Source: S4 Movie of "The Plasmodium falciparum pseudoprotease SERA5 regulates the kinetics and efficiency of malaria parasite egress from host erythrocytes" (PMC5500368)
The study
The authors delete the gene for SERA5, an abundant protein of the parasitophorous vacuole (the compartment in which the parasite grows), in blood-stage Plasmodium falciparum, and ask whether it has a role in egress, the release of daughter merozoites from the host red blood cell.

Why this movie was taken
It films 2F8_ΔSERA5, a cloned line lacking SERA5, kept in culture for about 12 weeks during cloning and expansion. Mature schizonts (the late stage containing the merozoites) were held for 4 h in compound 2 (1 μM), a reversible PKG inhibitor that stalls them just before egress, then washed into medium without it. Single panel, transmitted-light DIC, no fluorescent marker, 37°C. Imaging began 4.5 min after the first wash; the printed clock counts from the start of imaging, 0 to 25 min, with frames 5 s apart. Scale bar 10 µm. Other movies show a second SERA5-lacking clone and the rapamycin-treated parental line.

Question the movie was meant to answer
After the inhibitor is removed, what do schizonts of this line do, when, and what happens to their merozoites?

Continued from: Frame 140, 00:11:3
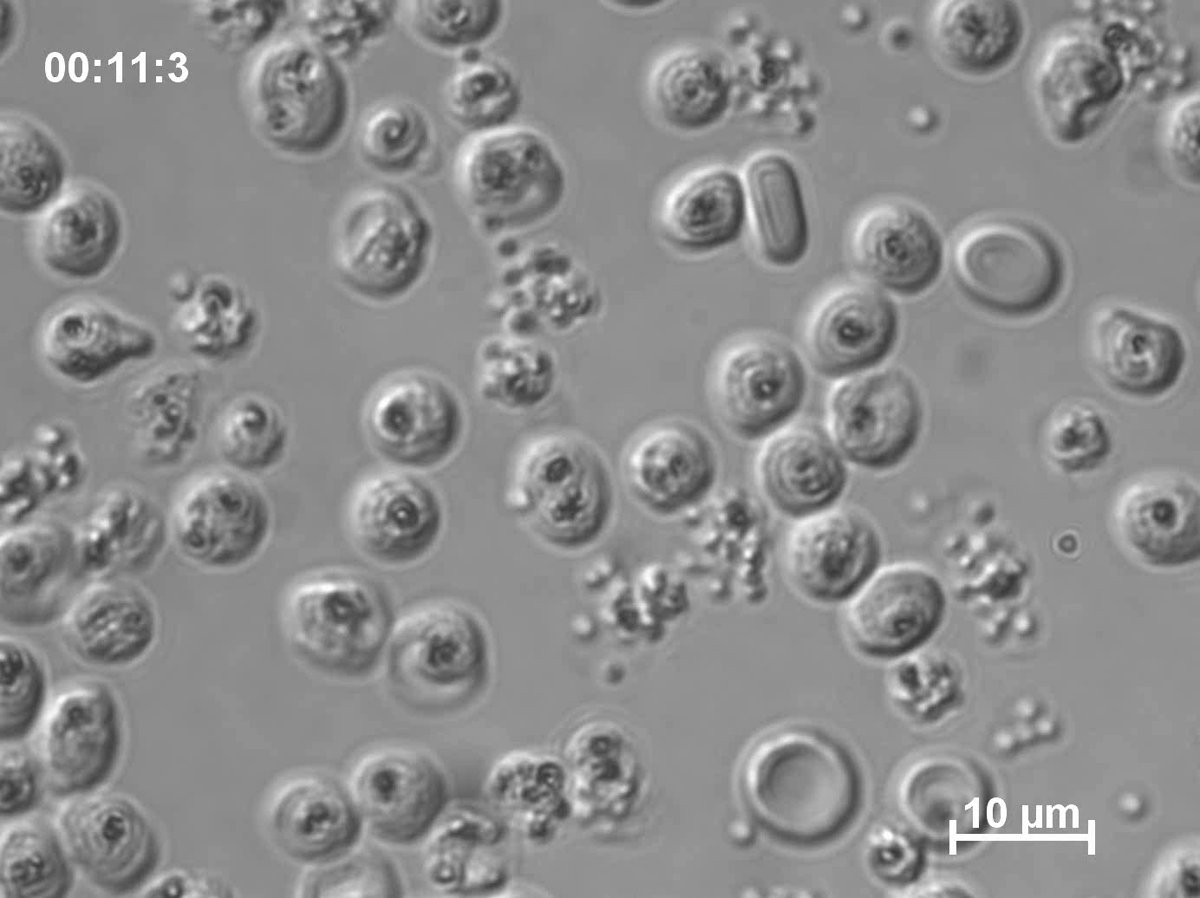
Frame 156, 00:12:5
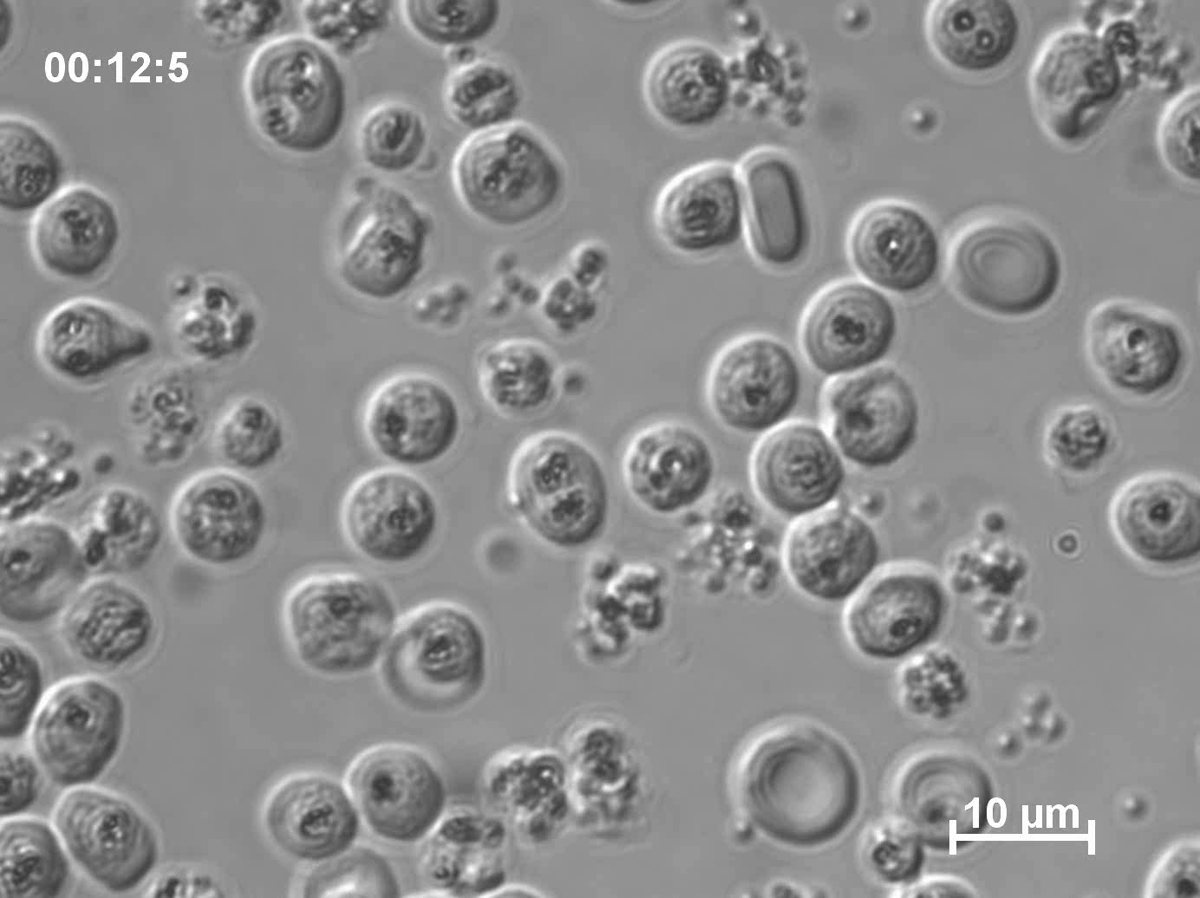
Egress pauses in this field: I see no new clear rupture between about 16 and 17.5 min after the wash, so release without SERA5 comes in an irregular, cell-by-cell sequence. The next-to-last schizont in the chain, which I thought might go next, keeps its outline despite its distinct granular contents. If its vacuole has already opened, which DIC cannot show, the red cell membrane has held for more than a minute since. Several other schizonts look more evenly granular, but a slight focus change could account for that.

Separation is the clearer change. A loose merozoite clump left of the chain opens into an arc, then splits within about a minute into a small group, a few near-singles and a tighter remnant. Its contacts are therefore breakable and shared membrane does not tie all the parasites together, though the surviving subgroups suggest local adhesion or tethers. The group below the central schizonts instead draws closer, and the clump under the chain stays compact, so dispersal varies between clumps.

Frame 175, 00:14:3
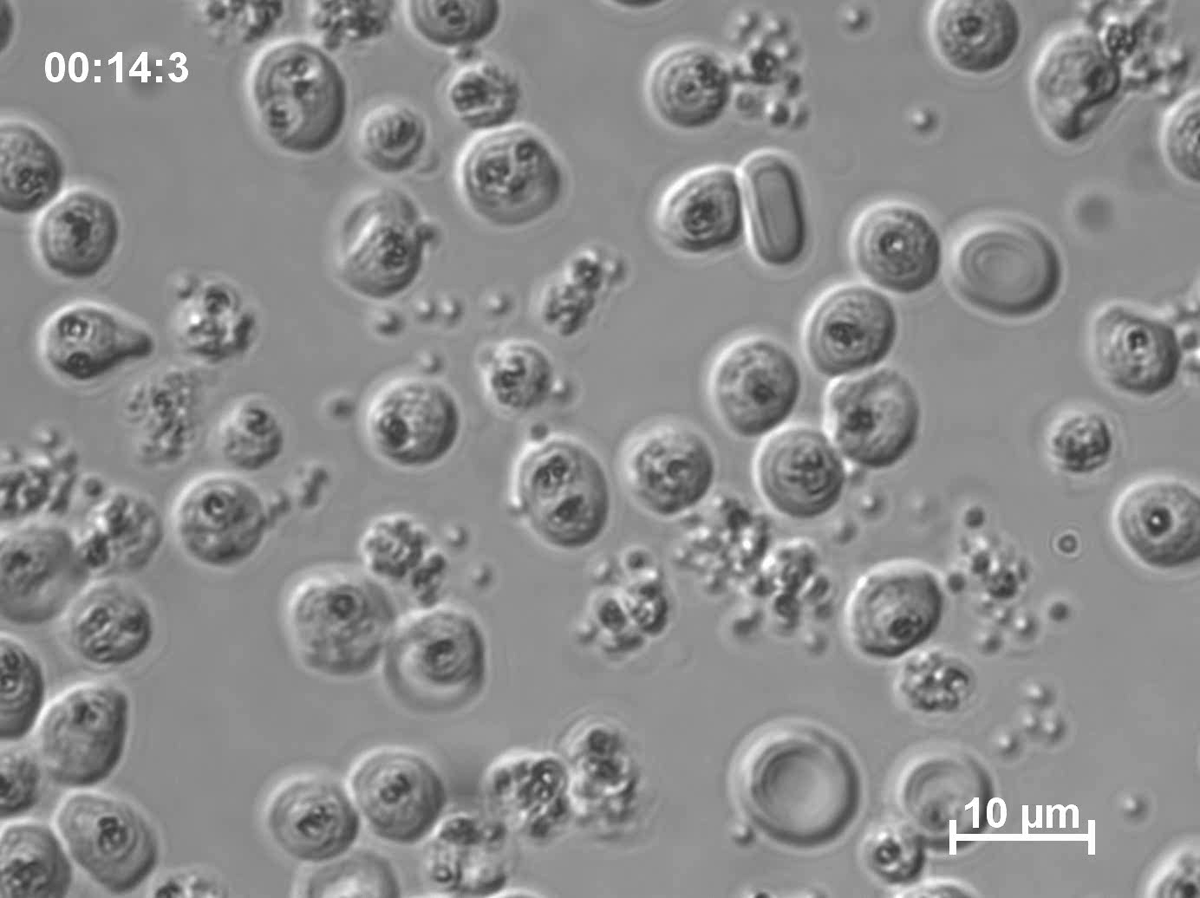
Egress resumes after the short pause: two more schizonts rupture without SERA5, making at least eleven clear releases. The lower cell of the stacked pair left of centre goes first, about 17.5 min after the wash. The next-to-last schizont in the chain follows about 19 min after the wash, vanishing within 5 s. That cell had shown separate merozoites inside an intact outline for nearly 3 min, so its host membrane outlasted a change inside, most likely vacuole opening, and then failed abruptly.

Merozoites from the first cell shed small groups within about half a minute; a few come to rest against a neighbouring schizont while a core stays clumped. The earlier arc now has well-spaced singles beside a persistent tight remnant, and the group right of the chain also loosens. Separation therefore continues after rupture, but unevenly, consistent with local adhesion or tethering.

The granular schizont left of the chain, the former central teardrop, remains intact although its contents shift repeatedly; its vacuole may have opened. Merozoites at the right edge appear from outside the field.

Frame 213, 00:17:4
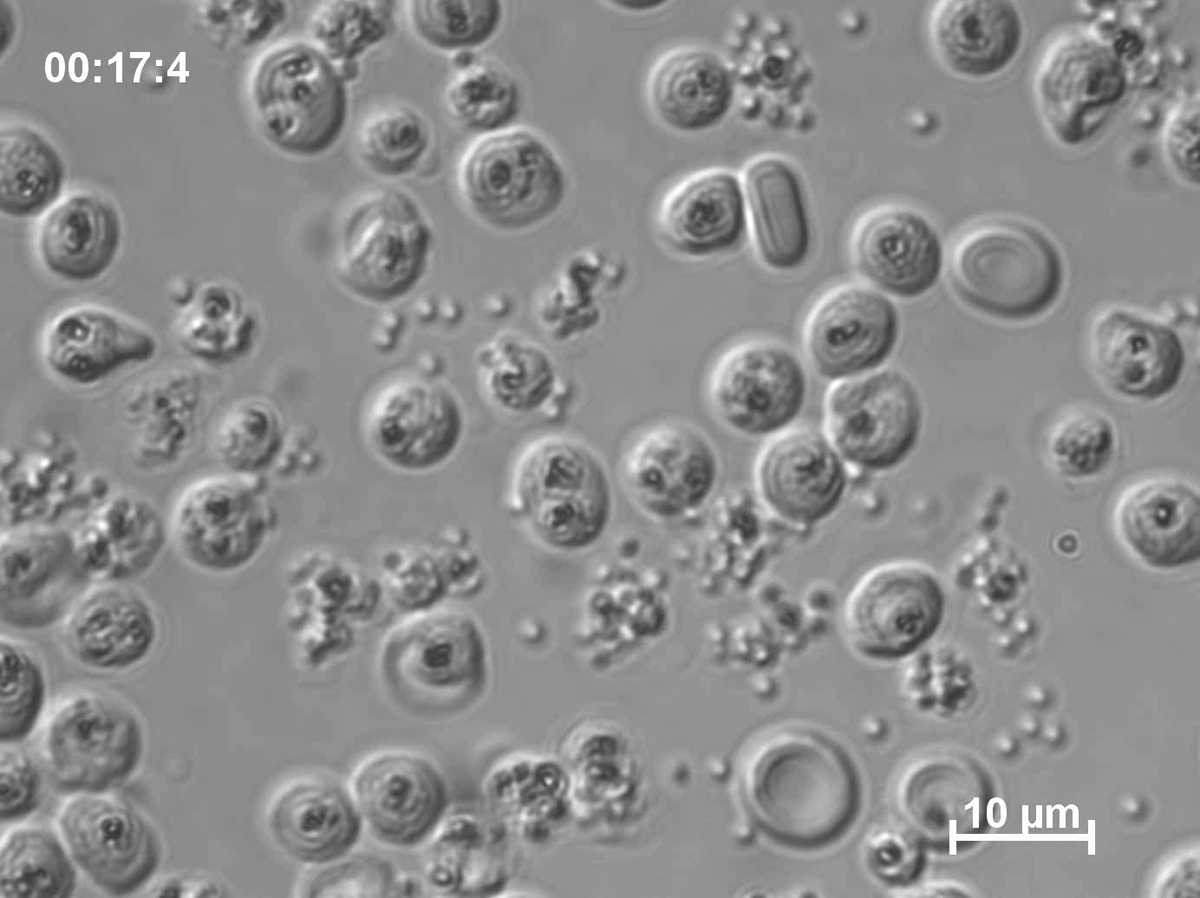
Egress slows but continues without SERA5: one more schizont ruptures about 20 min after the wash, at least the twelfth clear release. This large granular cell, beside a schizont that has a wide cytoplasmic crescent, had lost its own crescent several minutes earlier, so its vacuole had probably opened well before its outline failed within 5 s. Its merozoites shift and stretch around dark haemozoin along the neighbour, yet remain one clump more than a minute later.

Others appear to be advancing without bursting. An angular schizont at the lower left becomes rounder and granular early on, then holds its outline for at least 2 min. The granular schizont left of the chain keeps rearranging its pigment and contents, suggesting a mobile interior; its vacuole has probably opened while the red cell membrane holds.

Older groups loosen unevenly. The upper group now spreads as spaced merozoites around residual haemozoin, while the tight remnant of the arc persists. Slow, local separation still fits adhesion or membrane tethers, but neither is visible.

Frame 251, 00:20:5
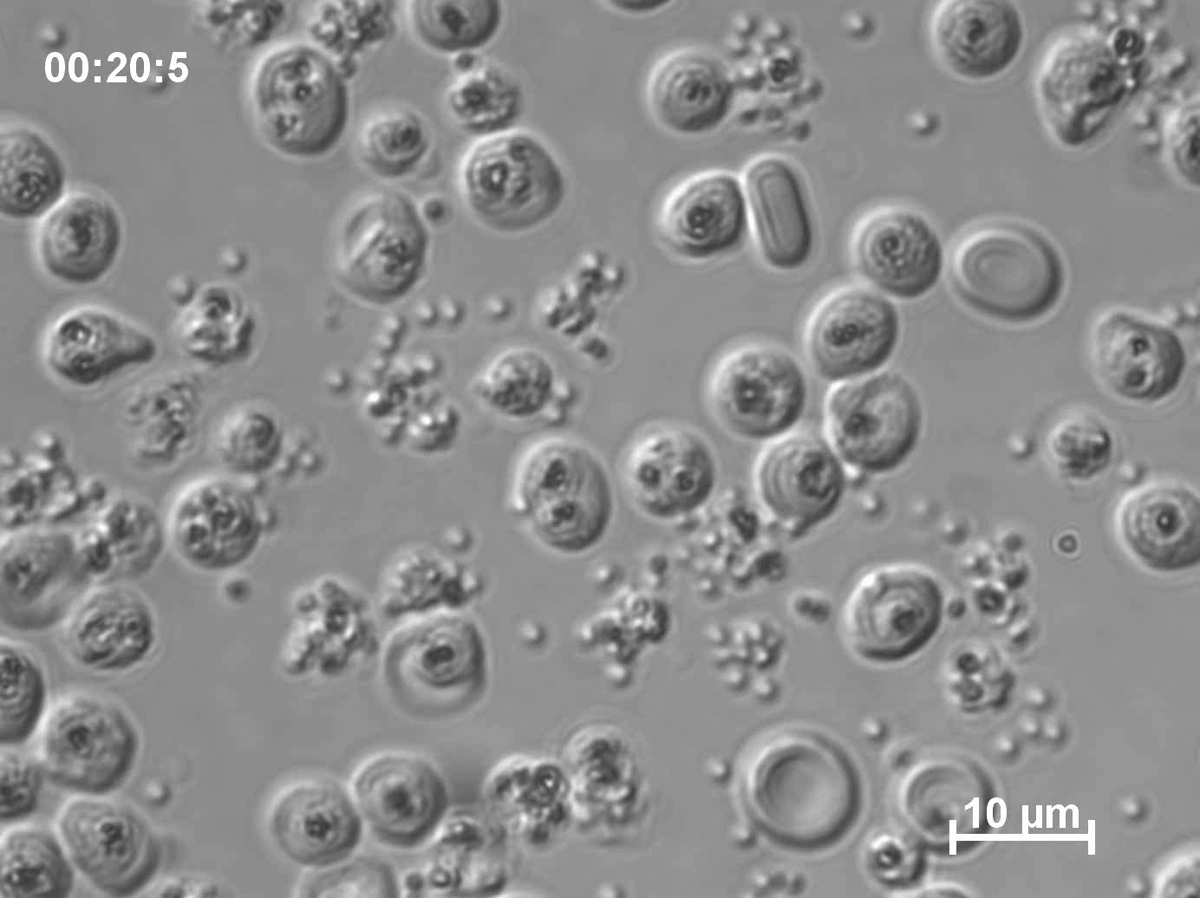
Egress without SERA5 has slowed to occasional events: one more schizont ruptures, at least the thirteenth clear release. The round granular cell left of the oval two-pigment schizont shifts its haemozoin and contents for about a minute inside an intact outline, then bursts within 5 s, roughly 23.5 min after the wash. A mobile interior followed by abrupt loss of the host membrane again fits vacuole opening before red cell rupture, though DIC does not show the vacuole membrane itself.

Its merozoites spread slightly around the haemozoin but remain grouped nearly 2 min later. Older groups still separate unevenly: the one below the central cells spreads, while other cores persist. The spaced singles from the earlier arc barely move, probably having settled on the glass.

The similarly mobile schizont beside the chain stays unruptured, so internal rearrangement does not set a fixed delay. Many others, including the left teardrop cell, remain intact about 25 min after washout; they may be less mature or unable to proceed.

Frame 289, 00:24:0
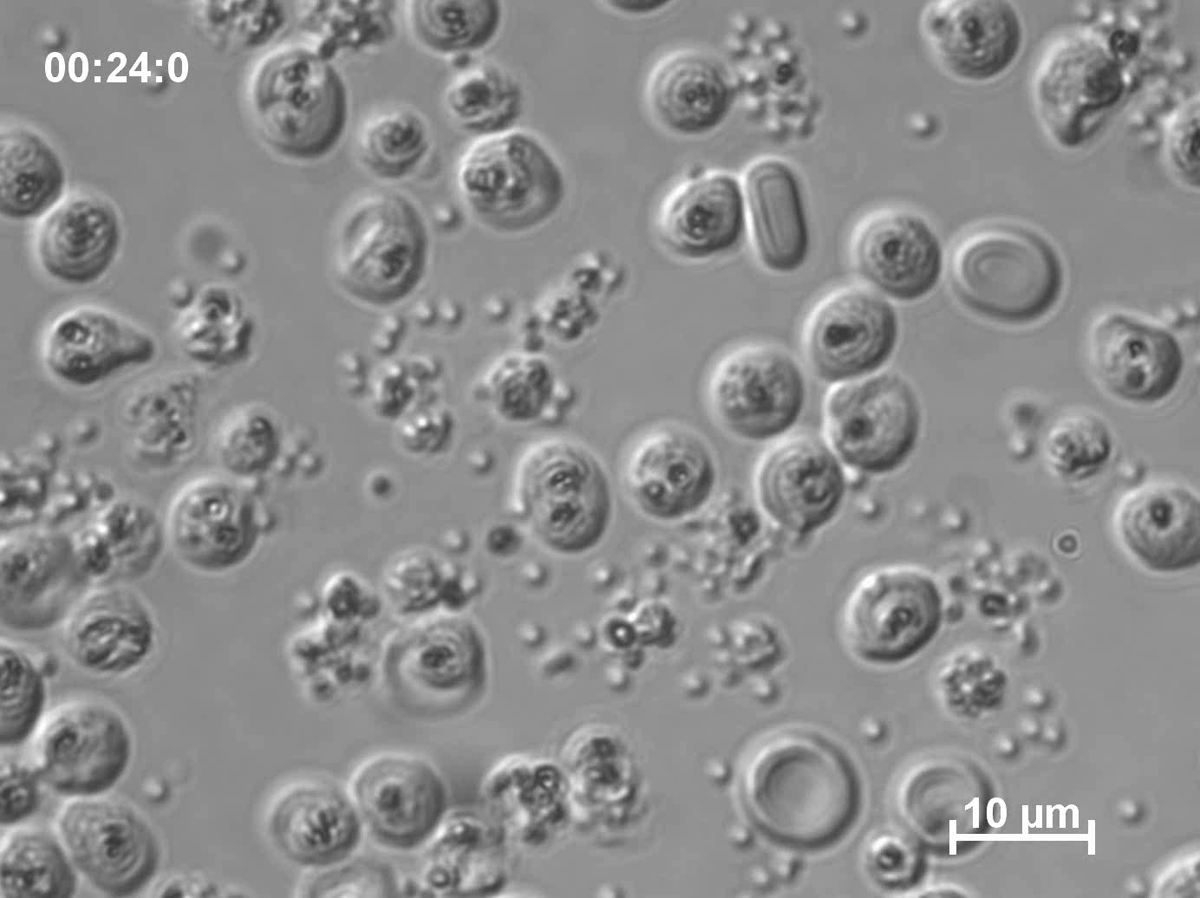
Egress pauses again: I see no new clear rupture between about 25 and 28.5 min after the wash, so the count without SERA5 stays at thirteen. The permissive wave has probably mostly passed in this field, leaving schizonts that are less mature, slower to regain PKG signalling or unable to proceed. The left teardrop cell keeps its tail. Three cells keep shifting their haemozoin or contents inside continuous outlines: the former central teardrop, the granular chain cell above it, and the former lower left teardrop. Their interiors are mobile, probably with open vacuoles, yet their red cell membranes hold, in the last for many minutes, so mobility alone does not predict imminent rupture.

Released merozoites continue to rearrange slowly. The clump below the oval schizont thins to a pigment-bearing remnant with a few separated merozoites nearby, and a pigmented subgroup moves away from the main clump at the crescent-bearing cell. Other cores stay compact, including a rosette at the lower right about 13 min after its own release. Incomplete separation therefore persists, although within this movie alone I cannot attribute it to the deletion.

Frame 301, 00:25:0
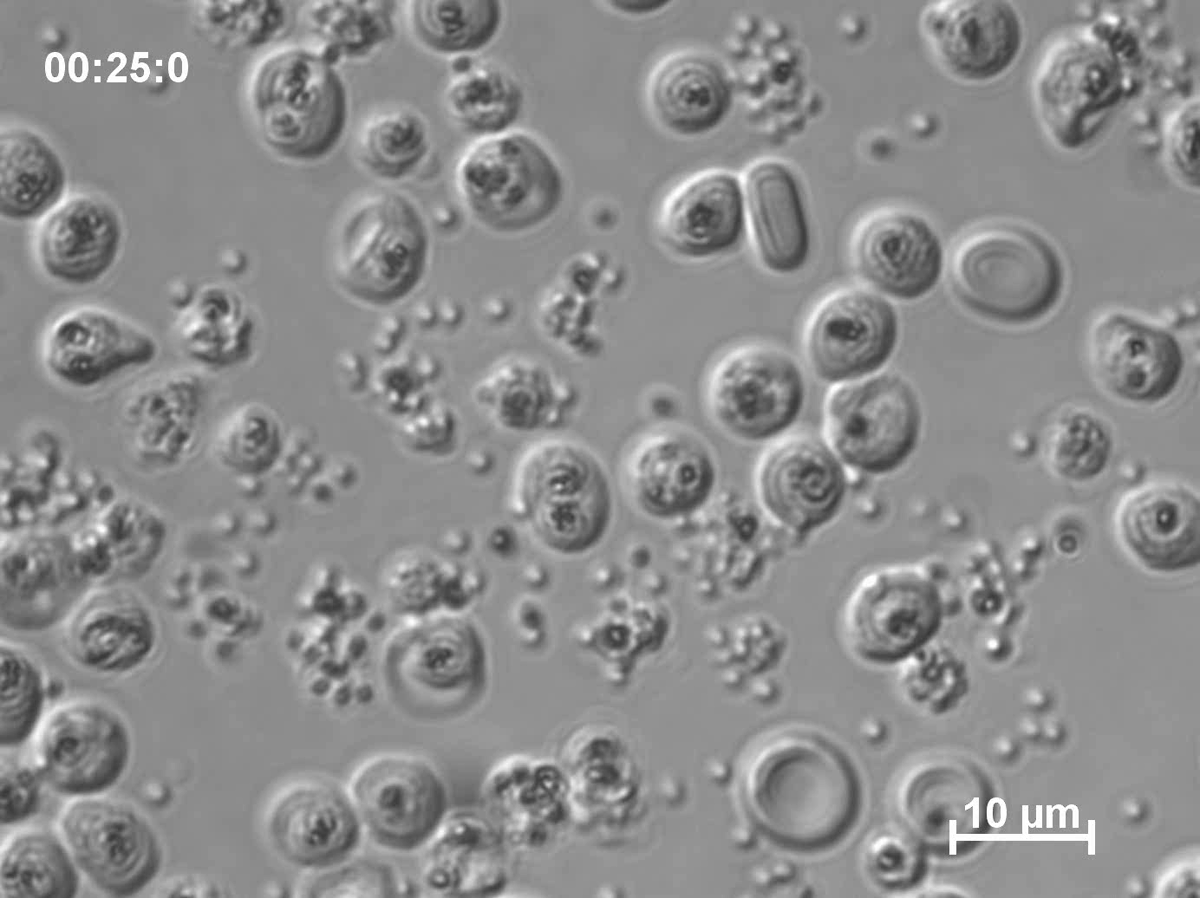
Egress without SERA5 has not finished: a fourteenth schizont ruptures about 29 min after the wash, so my view that the wave had mostly passed needs tempering. It is the former lower left teardrop, below the small bead-bearing body. Its contents had been shifting inside a round outline for about 19 min, probably with the vacuole open, before the host membrane failed within about 10 s. Within another 10 s or so its merozoites disperse several micrometres around a small haemozoin remnant, the cleanest release here. Loss of SERA5 therefore does not always hold merozoites together; retention probably varies with how completely their surface contacts or the surrounding membranes are broken, and the long wait may have given more time for that.

Older clusters still separate unevenly: the clump left of the crescent-bearing cell opens further, while the lower-right rosette drifts against a schizont without breaking up. The other two schizonts with mobile interiors remain intact. In this line SERA5 is dispensable for rupture, which ran from about 8.5 to 29 min after the wash. Whether its loss alters timing or dispersal needs SERA5-positive parasites, and 12 weeks in culture could have selected for compensation.

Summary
Mature schizonts hold their merozoites inside the vacuole membrane and the host red cell membrane. In other work, PKG activity triggers SUB1 discharge, vacuole rupture and then red cell rupture. After compound 2 washout, these SERA5-null schizonts stayed intact until about 8.5 min after the wash (clock about 4 min). They then ruptured one by one: nine clear releases by 16 min and at least fourteen by 29 min, leaving many unruptured. Host outlines usually failed within 5 s. Most released merozoites stayed near their haemozoin in clumps about the size of the host cell or a little larger, and many clumps loosened over minutes.

Rounding and internal movement came long before rupture in some cells. The lower left teardrop rounded by clock 5 min, then churned inside its outline until it burst near clock 24 min. The central teardrop rounded by clock 9 min and was intact at the end. A large crescent-bearing cell lost its crescent by clock 13 min and burst near 16 min. In other work, sudden visibility and movement of merozoites marks vacuole rupture (PMC8167364), so red cell rupture probably lagged vacuole opening by minutes in these cells.

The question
Schizonts of this line do egress without SERA5: cells intact at clock 01:3 are replaced by free merozoites at 11:3, 17:4 and 25:0. Filmed ruptures ran from about 8.5 to 29 min after the wash, asynchronously. Merozoites usually separated slowly and incompletely, with tight cores persisting at 25:0, although the last release dispersed well.

This movie has no SERA5-positive cells, but the paper's other movies do. In S1, a mock-treated schizont's merozoites spread over about 14 µm within some 10 s, whereas newly SERA5-null schizonts, and clone C6 in S5, leave clumps like those here. In S9, schizonts of this line carrying a SERA5 gene scatter while their neighbours clump. Clumping is therefore best explained by loss of SERA5, and 12 weeks in culture did not remove it. Timing is less clear: S1 null schizonts burst from the start of filming and the S1 control only after about 5 min, but here the first release, at about 4 min, is only slightly earlier and the rest are slow. These are single fields from separate recordings. A review of this work describes SERA5 as regulating the kinetics and efficiency of egress (PMC7610674). DIC does not show the vacuole membrane directly.

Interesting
1. Some schizonts rearrange their contents for minutes inside an intact outline, one for about 19 min before bursting and others to the end. Their vacuoles have probably opened while red cell membrane breakdown lags or fails. Fairly sure of the delay, unsure of its cause. Test with a fluorescent vacuole membrane marker, a host membrane permeability dye and SERA5-positive controls.

2. Clumps separate unevenly: some shed small groups from tight cores, while the last release, from the cell that waited longest, disperses within 10 to 20 s. A long wait between vacuole and red cell rupture may let surface contacts or membrane remnants be cleared; early rupture may leave merozoites tethered. One cell cannot establish this, and others with shorter waits clumped to varying degrees. Test by relating dispersal to that interval cell by cell, with membrane dyes and MSP1-processing assays on released clumps.

3. Several cells hold two haemozoin bodies, probably double infections: the central oval, an oval at the upper left and the left teardrop never rupture, and the lower left teardrop bursts last of all. Two parasites might be out of step, or delay opening of their shared host cell. Confidence is low with four cells and no stain. Test by scoring rupture in singly and doubly infected cells, staining nuclei for maturity.

